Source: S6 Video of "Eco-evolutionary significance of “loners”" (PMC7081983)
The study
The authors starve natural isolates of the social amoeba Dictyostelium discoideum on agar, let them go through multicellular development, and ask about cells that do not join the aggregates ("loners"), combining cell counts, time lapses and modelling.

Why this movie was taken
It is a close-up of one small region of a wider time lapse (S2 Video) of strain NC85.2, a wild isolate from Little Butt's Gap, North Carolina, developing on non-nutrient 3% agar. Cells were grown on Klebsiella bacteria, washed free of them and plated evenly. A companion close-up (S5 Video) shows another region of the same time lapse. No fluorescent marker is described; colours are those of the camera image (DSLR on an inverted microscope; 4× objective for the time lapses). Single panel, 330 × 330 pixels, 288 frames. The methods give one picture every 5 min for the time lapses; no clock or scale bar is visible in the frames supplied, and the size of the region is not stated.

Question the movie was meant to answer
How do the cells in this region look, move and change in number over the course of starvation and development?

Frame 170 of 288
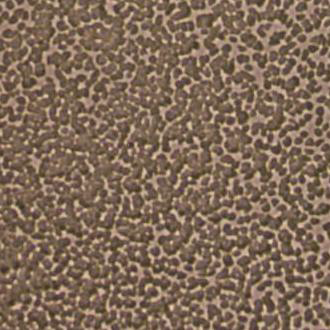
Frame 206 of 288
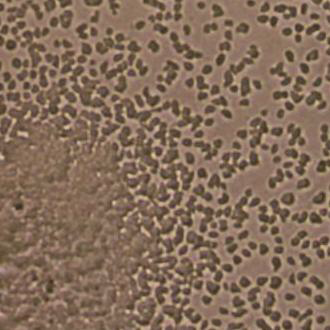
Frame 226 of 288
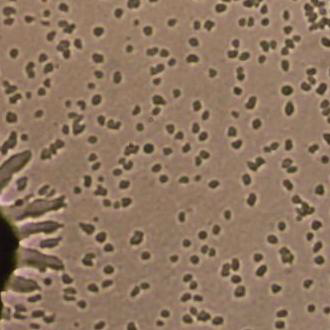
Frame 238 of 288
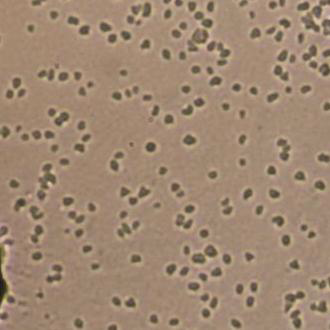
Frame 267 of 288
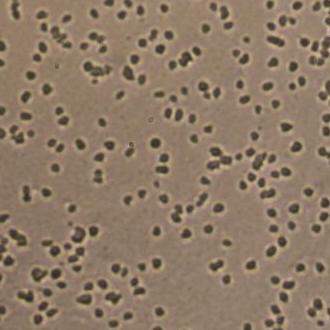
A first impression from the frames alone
Streams dissolve into a granular crowd, then reform at a shorter radius. Seen: a merged sheet (189) becomes aligned radial streams (197), then a granular mass with no clear alignment and a curved outer edge (205-206), then aligned streams again (214-222). The second set reaches less far into the patch. Known: in laboratory strains cAMP waves recur every few minutes, so one gap between waves is too short to explain a loss lasting at least two sampled time points. Inference: the collective may alternate slowly between a polarised, streaming state and a depolarised, crowded one, perhaps as the centre reorganises or adhesion and signal lapse locally. Cells lost at the outer edge during the lapse could become loners, which would link stream instability to how many cells stay behind.

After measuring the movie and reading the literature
Cell streams dissolve for half an hour, then re-form
In one filmed sector of one gathering group of social amoebae, the orderly streams of inward-moving cells lost their alignment and came apart at the edges for about 30-35 minutes, then formed again over a shorter reach.

First, the limits: this is one interruption in one sector of one centre. No signal or adhesion was measured, the centre is off field, and no other movie could provide a fair repeat. The cause is untested.

When Dictyostelium cells starve, they usually line up in streams that run to a centre. In this close-up of wild strain NC85.2, that order appears, largely disappears and returns. The first reader's observation holds: radial streams at about 192-201, a granular crowd with a curved edge at 203-209, and streams again from 210.

Alignment in the middle band falls from 0.34 to 0.06 and recovers to 0.41, against a baseline near 0.01. A measure that assumes no centre gives 0.45, 0.17 and 0.53, baseline 0.13. Weak alignment remains nearest the centre (0.08-0.19). Outer cells stay equally sharp, which argues against focus. The lapse lasts 30-35 min. The second streams are shorter.

At the edge the sheet separates into single cells: resolved blobs at 140-180 px rise about fourfold by frame 208, then the band inside follows. Far counts are flat at 206-210 between two falls, a marginal hint of a pause. Against a pause, the innermost texture kept shifting inward, weakly measured.

The wide movie places the centre just outside the field. A broad disc grows on this side of a small clump during the lapse and becomes the mound. Later streams are more parallel, as if meeting a broad front. Lower streams of the same centre are long at fresh key frame 211, so the event looks local. I infer, at about 40%, that the changing centre disturbed guidance. Against this, 0 of 2 other centres in the wide movie that became mounds showed a lapse, though its compression hides even the known event. Stream break-up by size control, or crowding that hides continuing flow, remain real rivals.

Two parts of the first interpretation fail. One interruption is not alternation. And cells freed in the lapse were mostly cleared, leaving no local excess, so a link to loners is not supported.

The source text, figures opened and supplement text do not report it. Published waves recur every 2-8 min. The nearest paper opened describes stream break-up ending in separate mounds; renewed streaming in the same sector is what is left as new, in a single case.

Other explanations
1. Aliased or gap phase of ordinary cAMP waves (about 10%): published periods are about 2.5-5.6 min, or 8 falling to 2-3 min. Seven successive low frames would need a persistent match of phase. Against me: a period near the 5-min sampling interval could in principle give slow beats, and alignment does flicker at 188-191. The physical separation of edge cells and shrinking outline argue against it.
2. Stream break-up by size control (counting factor) or falling adhesion (about 22%): fits cells separating at the edge; does not by itself predict re-streaming within minutes. Not excluded as the trigger.
3. Cells piling into a thick layer in normal loose-mound formation, hiding alignment while flow continues (about 22%): fits the curved edge, the inward texture shift and the remaining alignment near the centre. Separation of cells at 100-180 px argues it is not the whole story.
4. Focus, splice or compression artefact (about 2%): steady outer sharpness and gradual change argue against it.
5. Global disturbance such as light, drying or temperature (about 4%): at S2 key frame 211 the lower streams of the same centre are long and mature while those on the right are short, and another centre keeps streaming. S2 compression limits this test.

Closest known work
Nearest: PMC6592521 (passages read): streams break under counting-factor control, in wild type at about 10 h and strongly in tert mutants. Same: streams lose continuity. Differs: fragments form separate mounds or stop feeding the original aggregate; no return to streaming in the same sector in the passages read. Left as new: reversal within about half an hour, in one case.
PMC6478855 (passages read) and PMC6345914 (passages read): cAMP wave periods of minutes through streams and mounds; no half-hour loss of streaming in the passages read.
PMC3547869 (abstract opening only): collective periodic changes of contact and shape; not opened, period not compared.
PMC4184345 (abstract opening only): non-aggregating cells.
From memory only, a lead and not a test: classical descriptions of aggregates dispersing and re-aggregating.

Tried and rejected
- Radial frame-to-frame correlation for inward flow: recovers a synthetic 6 px shift and gives -2 to -4 px/frame within 250 px in the first streams, but decorrelates beyond the inner band in the lapse; flow in the crowd is not measurable.
- S2 as repeat control: failed its positive control.
- Loner link: density at 140-180 px falls from about 60 (208) to 12-14 (226-228), below or like neighbouring annuli, so no excess remains. Without tracks this cannot show which cells became loners.
- Slow repeated alternation: only one clear interruption; flicker at 188-191 is weak.
- Changed centre alone: rejected, since coherence that assumes no centre also falls.

